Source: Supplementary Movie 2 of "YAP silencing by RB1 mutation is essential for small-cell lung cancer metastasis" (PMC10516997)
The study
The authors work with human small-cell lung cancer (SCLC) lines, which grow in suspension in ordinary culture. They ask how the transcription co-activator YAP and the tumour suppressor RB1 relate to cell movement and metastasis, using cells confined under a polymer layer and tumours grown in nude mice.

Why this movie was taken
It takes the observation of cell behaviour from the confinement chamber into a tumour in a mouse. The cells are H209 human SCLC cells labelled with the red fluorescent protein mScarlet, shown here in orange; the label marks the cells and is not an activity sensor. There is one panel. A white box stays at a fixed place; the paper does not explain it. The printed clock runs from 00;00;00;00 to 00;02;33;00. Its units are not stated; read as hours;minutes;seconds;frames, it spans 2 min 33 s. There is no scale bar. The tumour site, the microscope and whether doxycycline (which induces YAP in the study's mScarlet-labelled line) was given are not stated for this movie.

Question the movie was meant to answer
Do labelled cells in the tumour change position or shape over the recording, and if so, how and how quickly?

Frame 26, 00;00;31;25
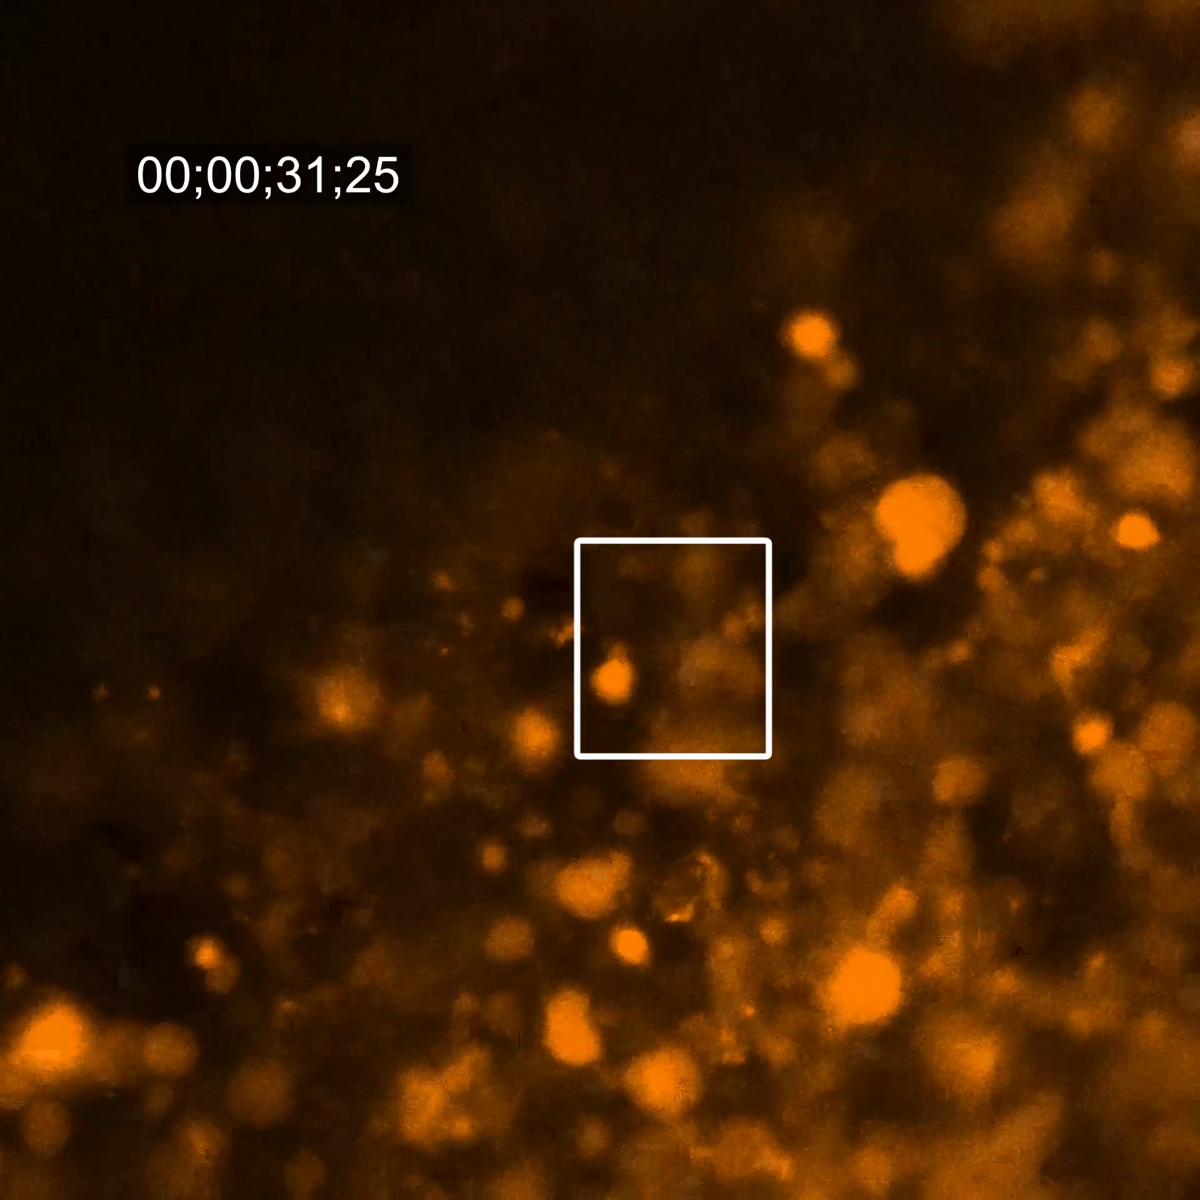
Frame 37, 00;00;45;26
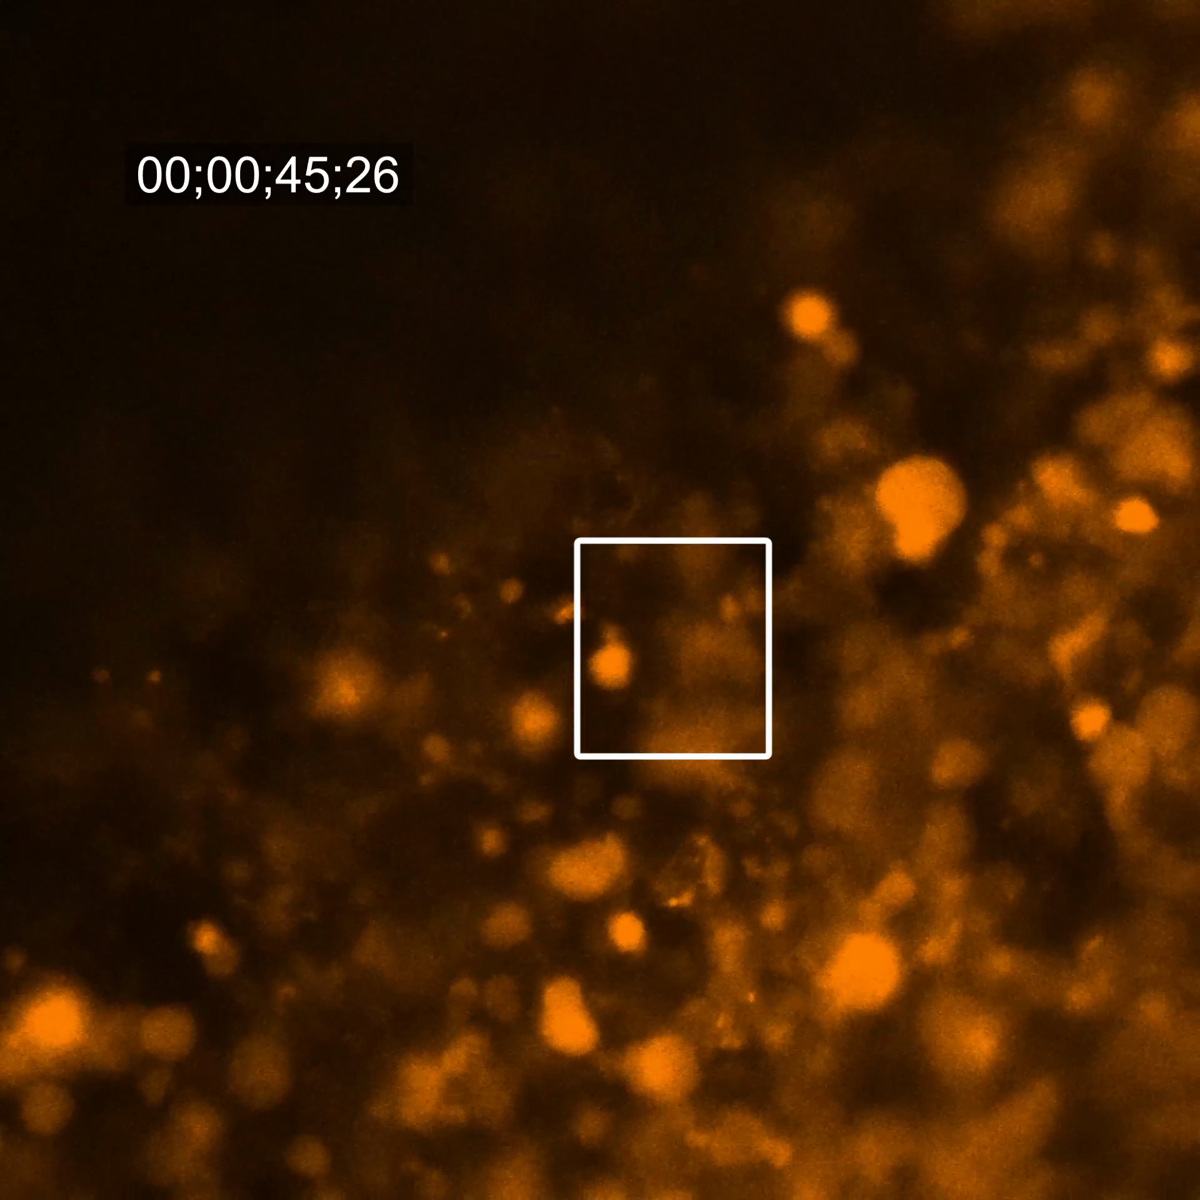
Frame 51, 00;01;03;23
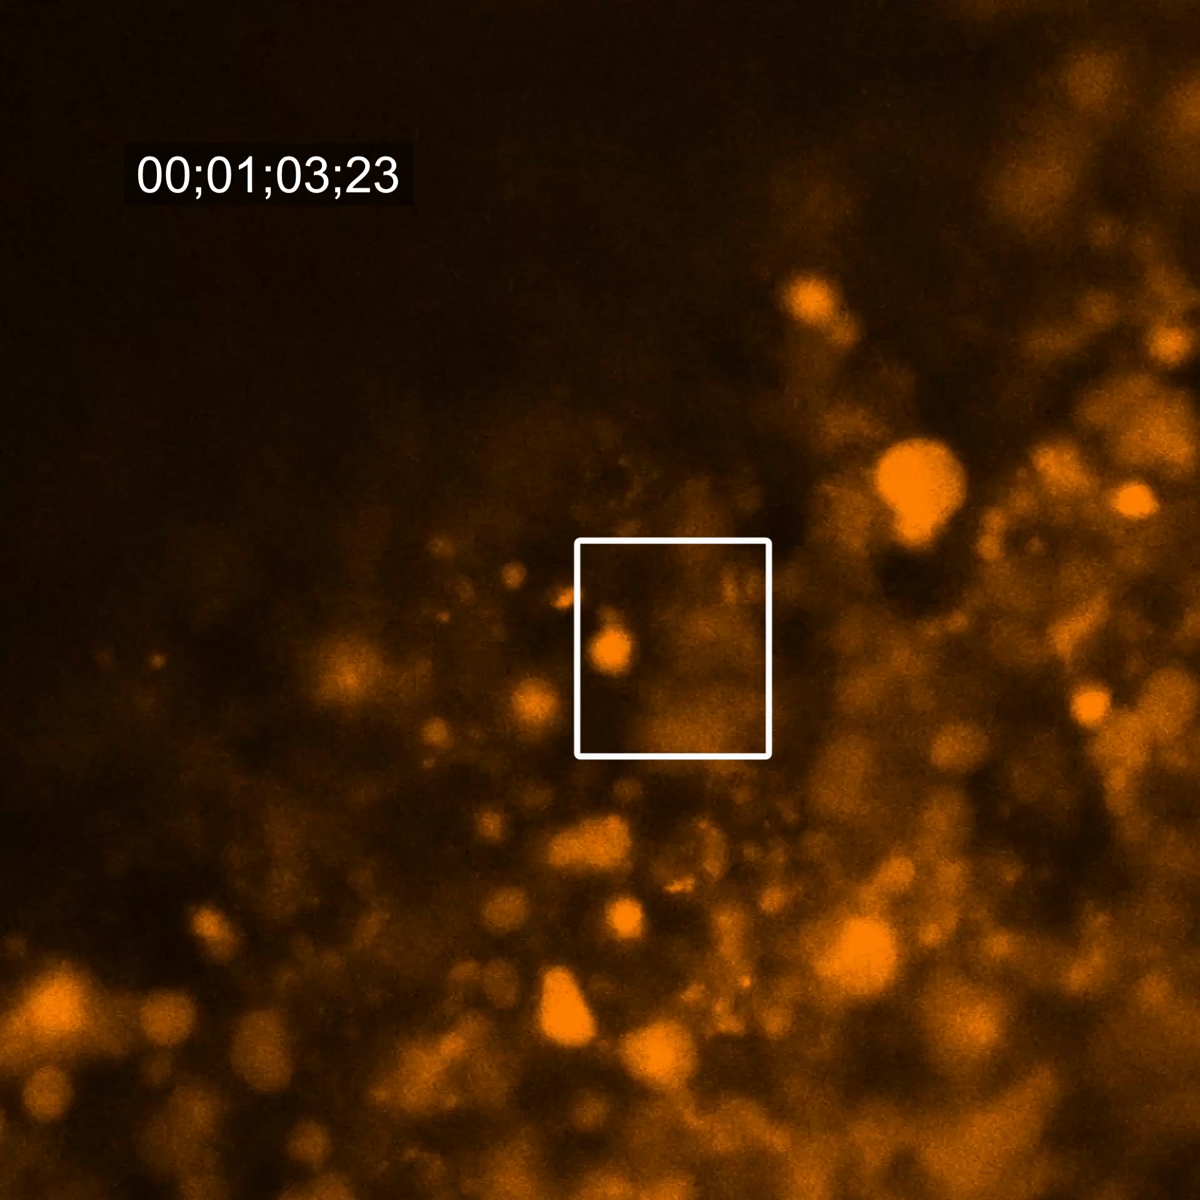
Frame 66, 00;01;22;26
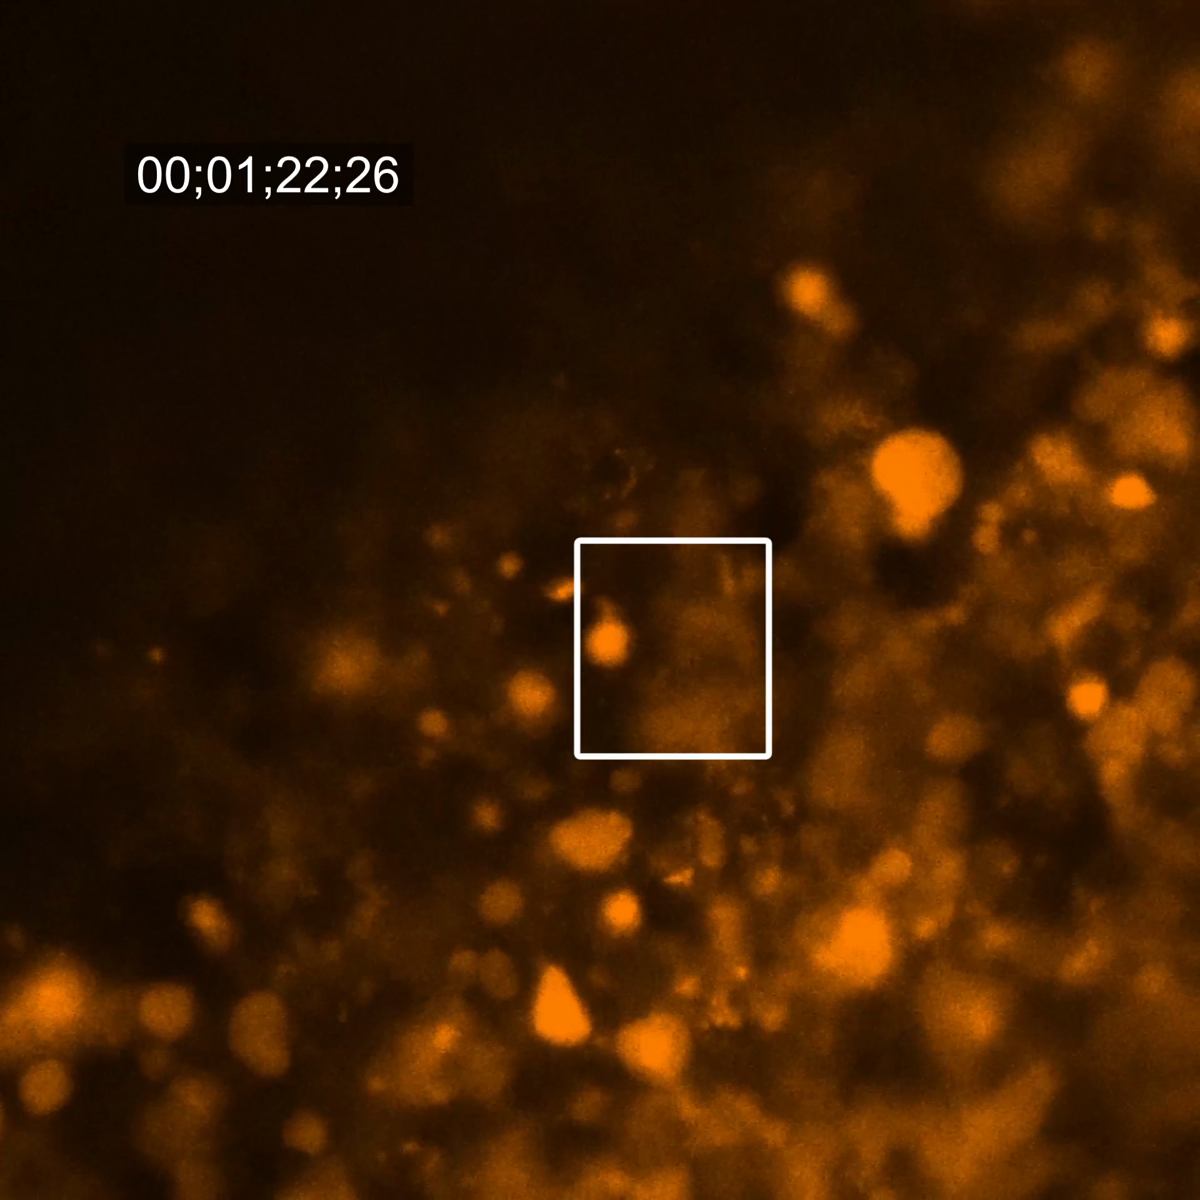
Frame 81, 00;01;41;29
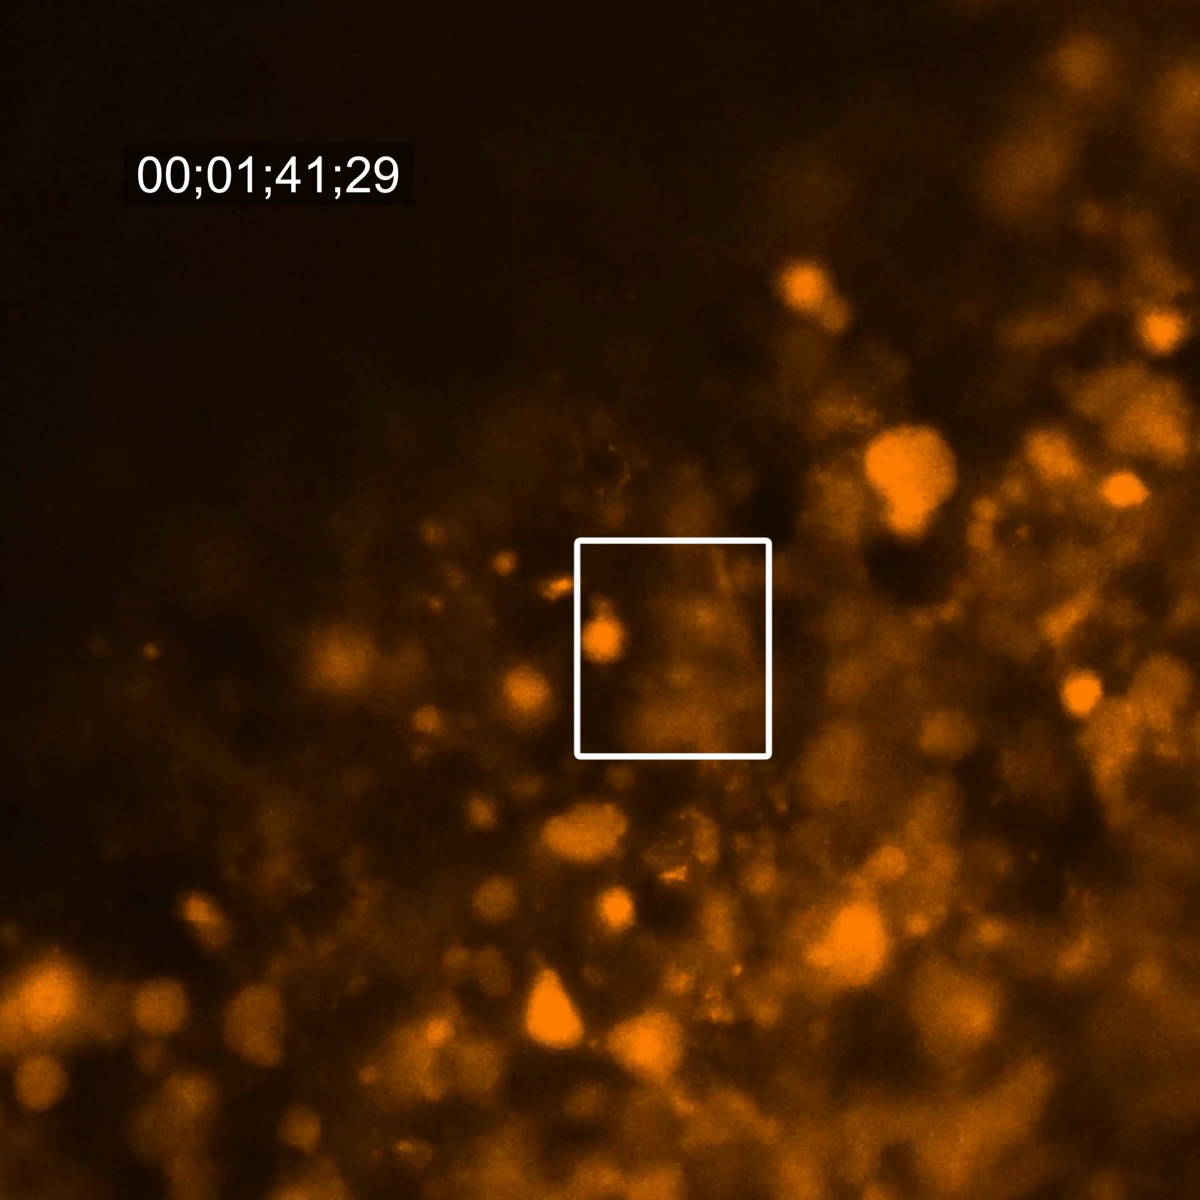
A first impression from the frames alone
A notched cell becomes a teardrop and lags behind the drifting tissue, with its pointed end and tail facing the way the tissue moves. Seen: the notch fills by about 1:04, the outline tapers, and a thin tail appears at the pointed end. The cell travels clearly less than the compact cell and the rounded cell on either side of it. Its broad end lies on the side it slips toward. Established: amoeboid cells can move with a broad front and a narrow trailing uropod; a cell tethered at one point in sliding tissue can also be drawn into a teardrop. Inference: the tail may be a trailing rear under tension, or a tether stretched because the tissue pulls it forward while the broad body is held. These predict opposite roles for the tail: passive trailing or load-bearing. Among cells in view from the start, this is the clearest departure from the shared motion.

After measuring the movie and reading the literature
One tumour cell slips and leaves a tail
In a drifting mouse tumour, one cancer cell tapered and moved about a third to nearly half of its own length relative to its neighbours, leaving a thin tail whose tip stayed with most of the nearby tissue; whether it crawled or was pulled is not known.

The cause cannot be decided from this movie: it has one focal plane, a changing focus and no actin or myosin signal. What can be measured is one cell's departure from its drifting neighbours.

Between frames 26 and 121, nineteen nearby features move by a median of (-28, -42) pixels, and this cell by (-38, -9), a slip of 33 pixels in y. The size depends on the reference: 21, 27 and 33 pixels against three segmented neighbours. Against an affine fit, 84 other features have a maximum residual of 22 pixels; the two patches on this cell give 33 and 37. The notch fills, the outline tapers and a thin tail appears from about frame 66-80, as the first reader described.

The tail is the most informative part. Over frames 76-121 its tip changes by under 1 pixel in the tissue frame while the apex retreats about 17, and its x position follows the tissue as well. It is fixed relative to two of three neighbours, but moves 9 pixels relative to the compact cell. A tissue-fixed tip is expected for a fibre left by a crawling cell and also for a tether, so the first reader's central question, trailing or load-bearing, stays open.

Several measurements went against my first reading. I had described a rear held still while the front advanced. At adaptive thresholds, apex and base slip almost together until frame 81 (frames 26-51: 5 and 9 pixels; 51-81: 13 and 12), and the cell is no longer at frame 51 than at frame 1. After frame 81 the apex moves more than the base, while the cell also fades. From frame 66 the cell moves 11 pixels down as tissue moves 5 up, which argues against simple holding, but the compact neighbour also moves down by 4.

I favour crawling at about 45%, with pulling or sliding layers and a tilted cell crossing focus at about 25% each. The stalk and bead between this cell and the rounded neighbour make a link possible, and neighbours dim as focus shifts.

The paper claims fast ameboid-like migration in tumours in one sentence. Figures 1, 2, 6 and Supplementary Figure 2 show no in-tumour track. The nearest paper opened describes pear-shaped stable-bleb cells in confinement and zebrafish embryos. New here is one tissue-corrected slip with a followed tail tip, in one cell of one movie; neither of two other movies gave a measured repeat.

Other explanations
Pulled or held by a connection, or by layers sliding past one another: about 25%. For: the rounded neighbour develops a stalk towards the cell with a bead between; the compact and rounded neighbours lag too, by 12 and 6.5 px, suggesting a local gradient. Against: the cell slips 21-33 px beyond each of three neighbours, and the dim neighbour 111 px away does not lag. A tissue-fixed tip is equally expected here, so the tail does not separate this from crawling.

Tilted or bent cell passing through focus: about 25%. For: neighbours dim, another cell appears, and this cell brightens then fades; the late shortening coincides with fading. Against: the compact cell's area varies only about 20% from its peak, suggesting a small focal change; but this assumes a sphere and thin optical sections and the display is saturated, so it is weak evidence.

Whole-field drift, tracking error, saturation or compression alone: about 5%. The affine residuals and three-threshold tip test speak against it.

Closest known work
Opened: PMC4328143 (passages) is the nearest. Same: pear-shaped cells with a large spherical front, fast in confinement, occasionally seen in living zebrafish gastrulae. Different: embryo cells; no tail tip followed in tissue in the passages read. PMC10516997 (source, passages): same movie and general claim; no account of this cell, its tissue-corrected slip or tail. What is left as new is one such measurement in one tumour cell, of undecided cause.

Abstracts only, not opened: PMC12887596 (retraction fibres behind amoeboid Dictyostelium), PMC10584351 and PMC4651903 (amoeboid carcinoma and melanoma cells), PMC7187339 and PMC3543396 (movement artefacts in intravital imaging).

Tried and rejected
Withdrawn after checking: rear pinned first while the front advances; 'longest at frame 51' (frame 1 is as long). Narrowed: the tip is fixed relative to 2 of 3 neighbours; counter-motion after frame 66 is partly shared by the compact cell. Rejected: whole-field drift and smooth shear. Uninformative: decorrelation of tissue as a focus clock. Failed: quantitative repeat in Movie 3, with the front placed by eye. No speed in µm/min is given because there is no scale bar.

